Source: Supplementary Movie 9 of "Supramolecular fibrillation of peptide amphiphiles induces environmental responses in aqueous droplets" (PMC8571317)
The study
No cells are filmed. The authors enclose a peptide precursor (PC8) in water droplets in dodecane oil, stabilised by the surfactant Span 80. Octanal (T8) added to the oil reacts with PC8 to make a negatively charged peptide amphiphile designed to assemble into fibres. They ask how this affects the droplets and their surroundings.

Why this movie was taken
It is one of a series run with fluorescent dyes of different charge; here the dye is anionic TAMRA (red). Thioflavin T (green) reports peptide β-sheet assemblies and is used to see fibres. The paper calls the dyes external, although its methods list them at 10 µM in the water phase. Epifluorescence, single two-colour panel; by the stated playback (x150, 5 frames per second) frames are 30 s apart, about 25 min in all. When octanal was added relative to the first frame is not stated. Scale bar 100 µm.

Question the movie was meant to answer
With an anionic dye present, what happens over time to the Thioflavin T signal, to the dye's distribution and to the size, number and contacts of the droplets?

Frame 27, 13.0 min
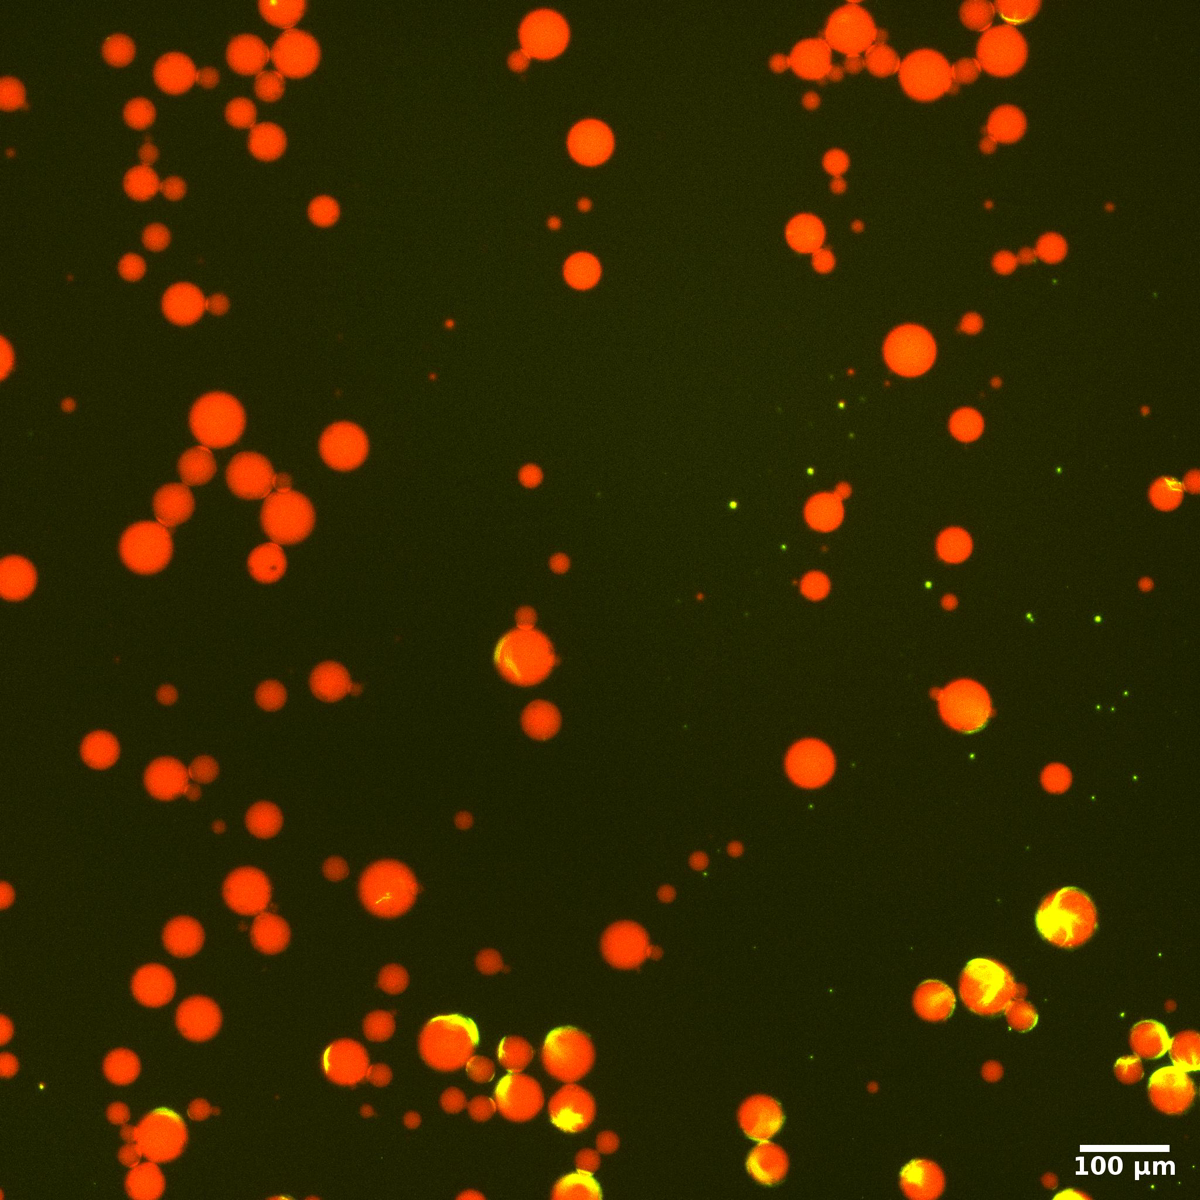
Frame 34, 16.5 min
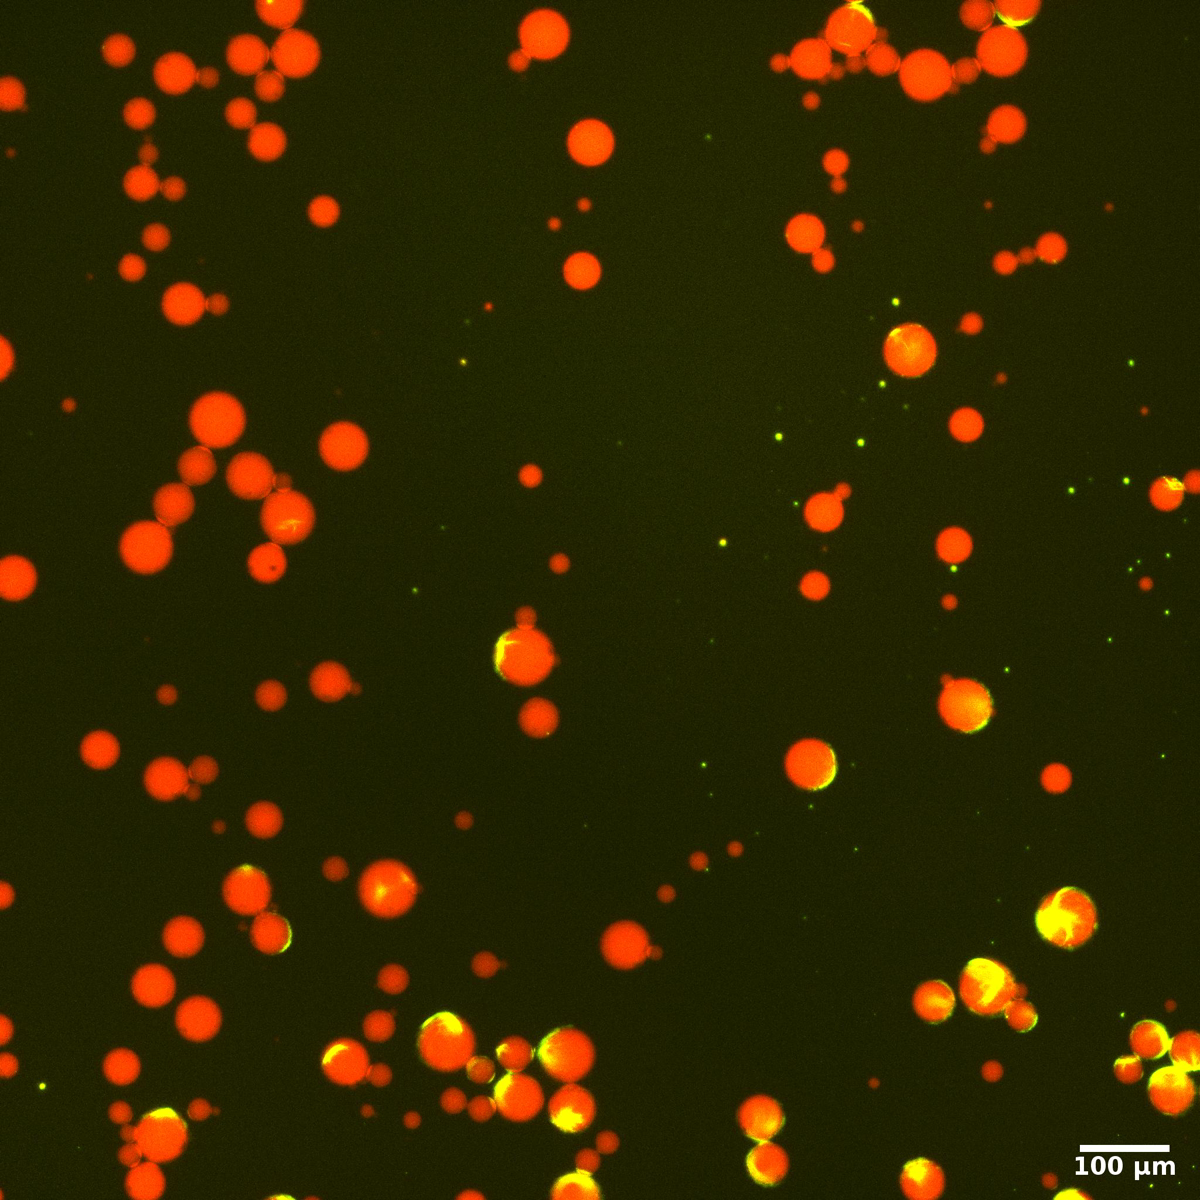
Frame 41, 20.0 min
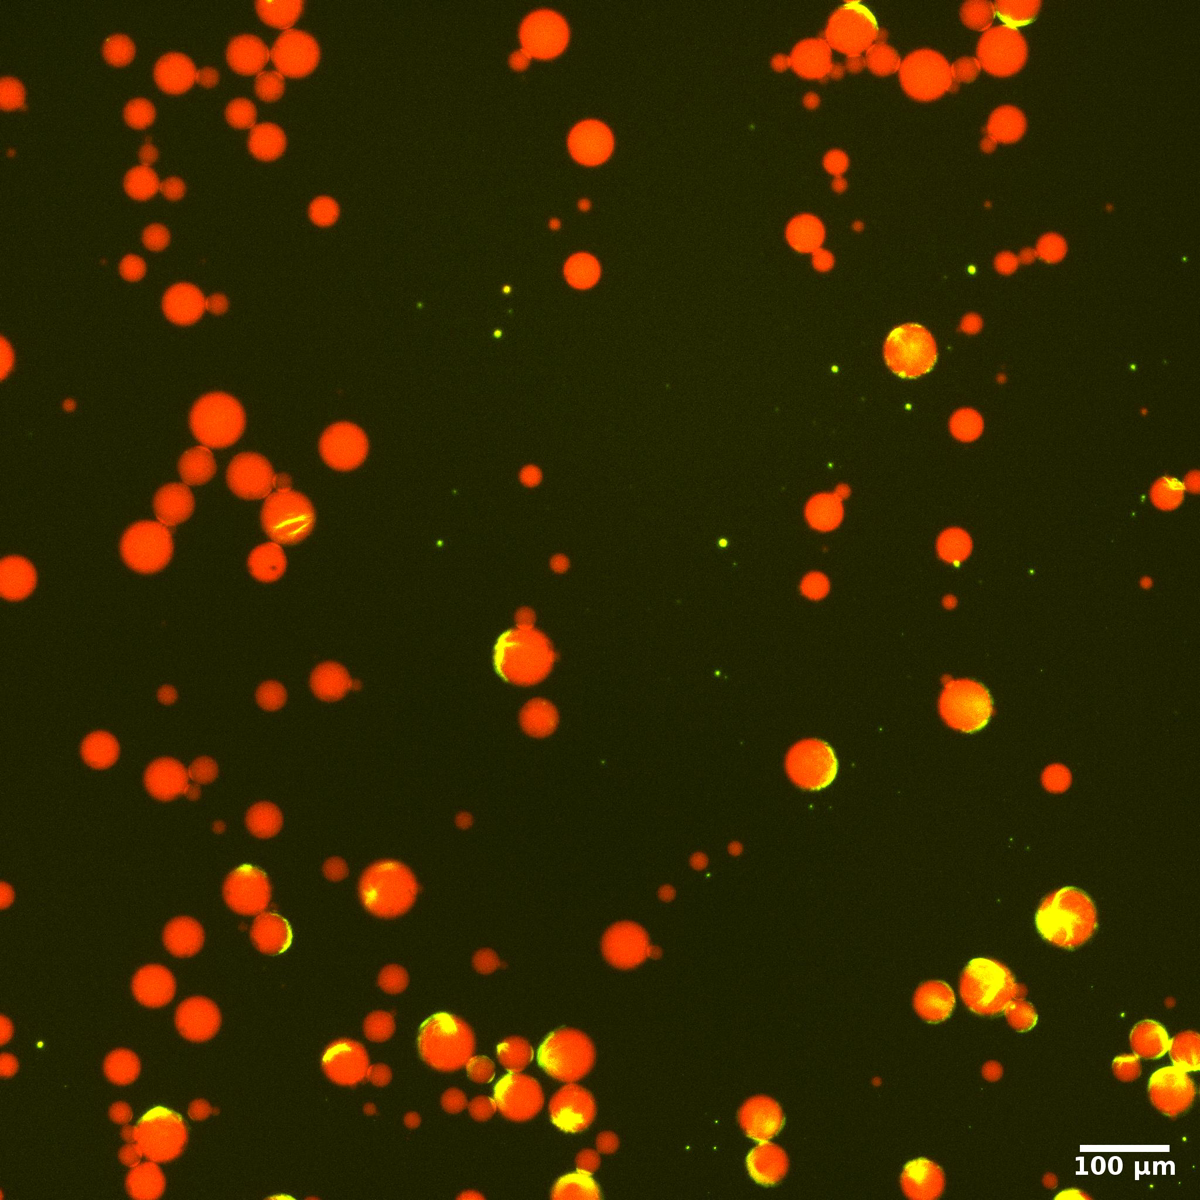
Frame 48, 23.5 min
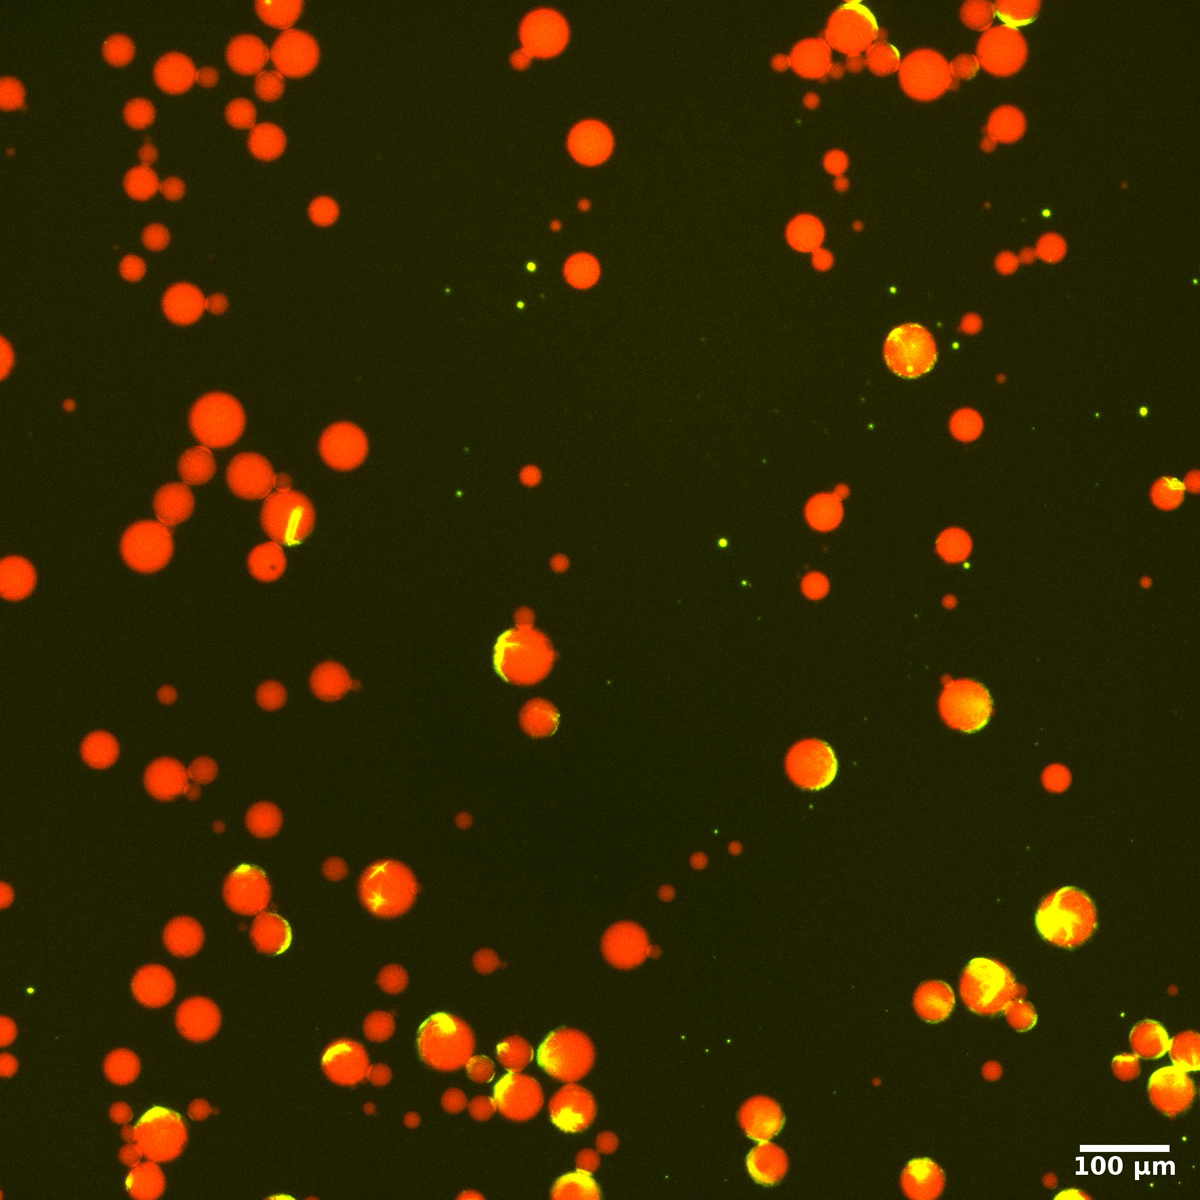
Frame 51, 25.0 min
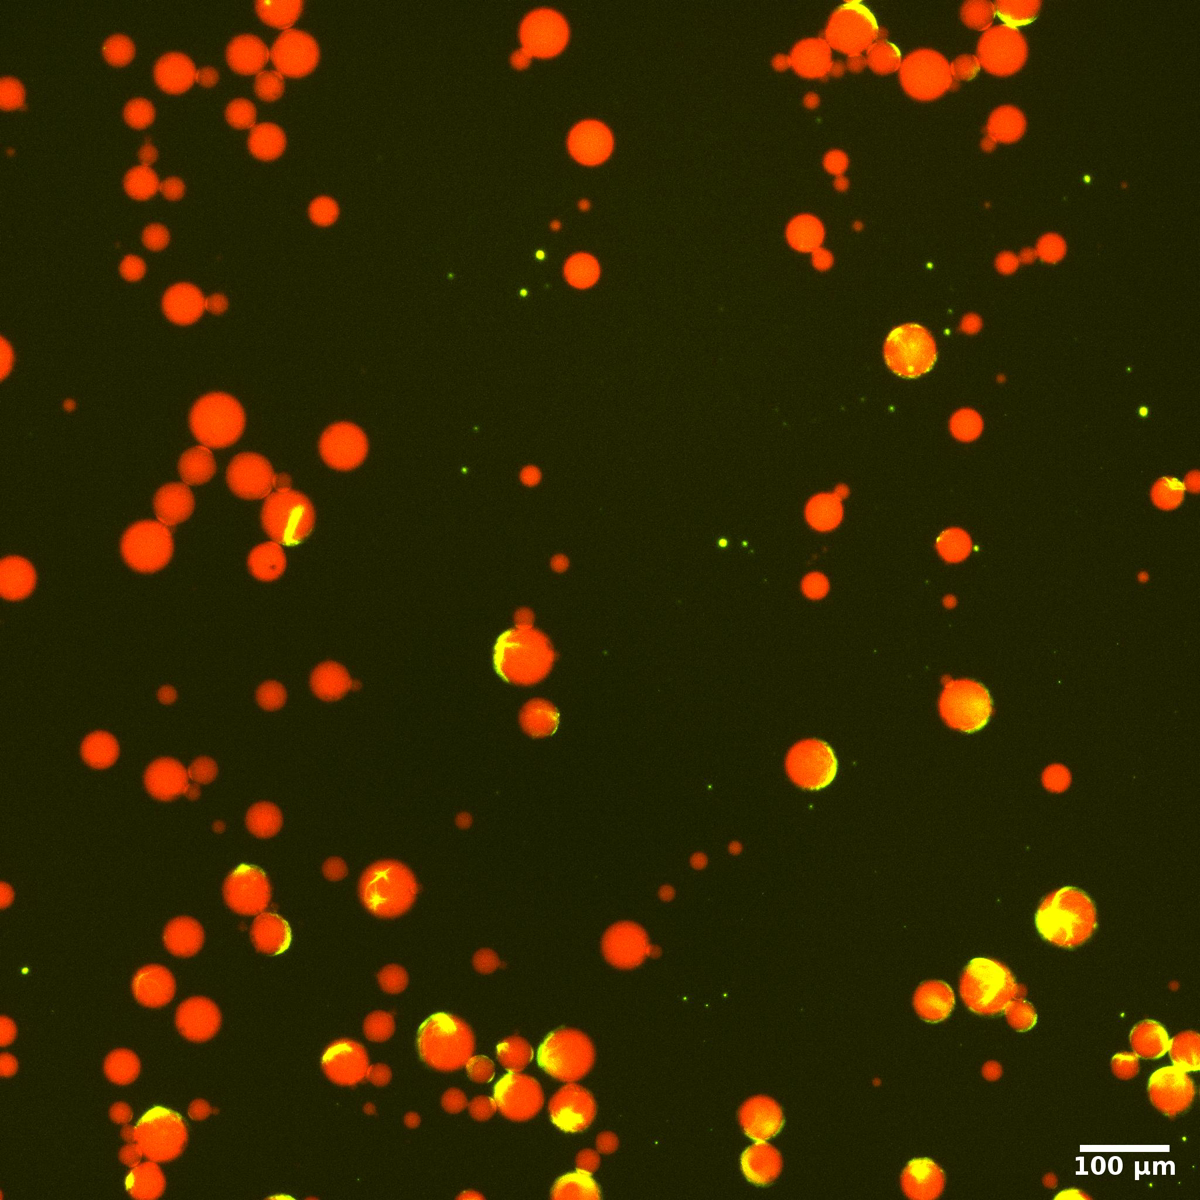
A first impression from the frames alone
ThT rim caps seem to lie at or just outside the TAMRA-filled disc, suggesting a dye-poor fibre shell. In the close-ups the rim caps show strong ThT with relatively little TAMRA, and they form a fringe at or slightly beyond the round TAMRA outline. The central droplet's cap looks jagged and protruding. A channel offset would push every cap the same way, yet these caps face opposite sides. Inference: the fibres may form a peptide-rich crust at the oil interface that excludes like-charged TAMRA, or may extend toward the oil. This is the one place where the movie could speak to dye exclusion, because the edge is less saturated than the interior. Blur, a thinner dye path at the rim and TAMRA saturation inside could give the same look.

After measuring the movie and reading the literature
Fibre caps line droplet edges; no dye-poor shell seen
Green fibre caps do stick out slightly past the red dye disc, but a fibre layer just inside the edge of a round, blurred droplet gives the same look, and red rose rather than fell in all 17 capped droplet rims that could be scored.

Tests that cannot be run come first: the movie has no raw separate channels, no ThT-only control and no marker of the oil interface, and no other movie contains TAMRA. So exclusion can be bounded here, not excluded outright.

What is seen. Around frames 26-33, Thioflavin T caps appear on the rims of the named TAMRA-filled droplets and last to the end. In four droplets viewed closely they face different ways, so they are not a colour shift. The reader is right about the fringe: in the lower-left droplet the green peak at onset is at 20.5 pixels, while the dye's half-level edge was at 19.2.

What is not seen is a dye-poor layer. If fibres strongly pushed TAMRA out, red should fall where a cap forms. It rose in 17 of 17 scoreable rims, and more than on the bare rim of the same droplet in all 17. In single-channel red the caps are bright arcs. The rise is mostly Thioflavin T showing in red, as in dye-free oil specks (red/green 0.56). After that correction the dye change has a median of -2.4%, or -0.6% with a coefficient of 0.50. Against my reading, 11 of 17 values are negative at 0.56 and two reach -11% and -14%; none reaches -20%. In the right droplet later residuals are larger, though clipping and creep affect those frames.

Why the fringe appears. A round droplet has almost no dye depth at its edge, so its disc looks smaller than the droplet. In three of three droplets fitted, the true interface lies 1-2 pixels outside the visible edge and the green peak lies inside that interface. A simulated fibre layer inside an evenly dyed droplet reproduces the fringe and the outward shift of the red edge, although in one droplet the measured peak is 1-2 pixels further out than simulated. Growth into oil is not needed. Edge arcs occur in all five other movies opened, none with TAMRA, and a fringe beyond a different soluble label occurs in 10a. Movie 11, without octanal, was not opened.

The paper already reports cortical fibres (Fig. 2, Supp. Figs 5 and 11, Movie 4) and gives no TAMRA rim profile. PMC11322001 shows comparable peptide shells.

Verdict. The cap position is real and ordinary. The 'dye-poor shell' is most likely optics and display (about 85%); a weak or very thin exclusion remains untested.

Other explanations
1. Dye-excluding anionic fibre layer. For: 11 of 17 corrected changes are negative at 0.56, two beyond -10%; residuals deepen with dye level in the right and central droplets. Against: red rises in 17 of 17; at 0.50 the median is -0.6% and none passes -10%; none passes -20% at either value. A projected dye loss of 20% or more is ruled out in those 17; a few percent, or strong loss in a layer thin against the droplet depth, is NOT. About 9%.
2. Fibres protruding into oil. For: jagged fringe; the central outline moves out about 2.4 px. Against: ThT peaks lie inside the fitted interface in 3 of 3, and brightening alone moves the red half-level by up to about 2.5 px in simulation. Droplet movement contributes (bottom and right edges creep inward 0.5-1.1 px). About 4%.
3. Global channel shift. Against: opposing caps behave alike in 4 of 4. Under 1%.
4. TAMRA recruited to caps. For: red rises; one rim at +14% after correction. Against: median is about zero or slightly negative. About 1%.

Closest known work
PMC8571317 (source, opened): same cortical fibre layer; no dye-exclusion test at the rim. PMC11322001 (nearest other paper, opened, passages): FF peptide fibres form elastic shells near the oil-water interface of water-in-oil droplets by confocal; different peptide, no like-charge dye exclusion in the passages read. PMC12934255 (opened, passages): FFM fibres anchored near the water/oil interface, binding enzymes; recruitment, not exclusion. PMC7545199 (abstract only): dye lifetimes change within microns of the droplet periphery, so rim signal need not equal concentration. Left as new: nothing positive, only a bound on projected TAMRA loss under caps in 17 rims of this movie.

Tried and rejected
(a) Whole-field regression of red gain on green gain gave slopes falling from 0.72 to 0.34 with prior TAMRA level, which looks like exclusion. A follow-up gave implausible slopes (2.6 near rims), because droplets drifting into pixels also add green. Replaced by crosstalk-corrected analysis in 4 droplets and 17 rims.
(b) Late frames rejected for dye amounts because of clipping.
(c) The injected 20% loss in a check is plain subtraction, so it shows only the size of effect relative to the spread, not detection power.
(d) Movie 10a angular profile kept qualitative: few sectors, neighbours, possible inter-channel motion; some sectors showed no offset from the blue edge.
(e) Movie 10b is a bright-field merge; arcs on the dark rim were judged by eye.

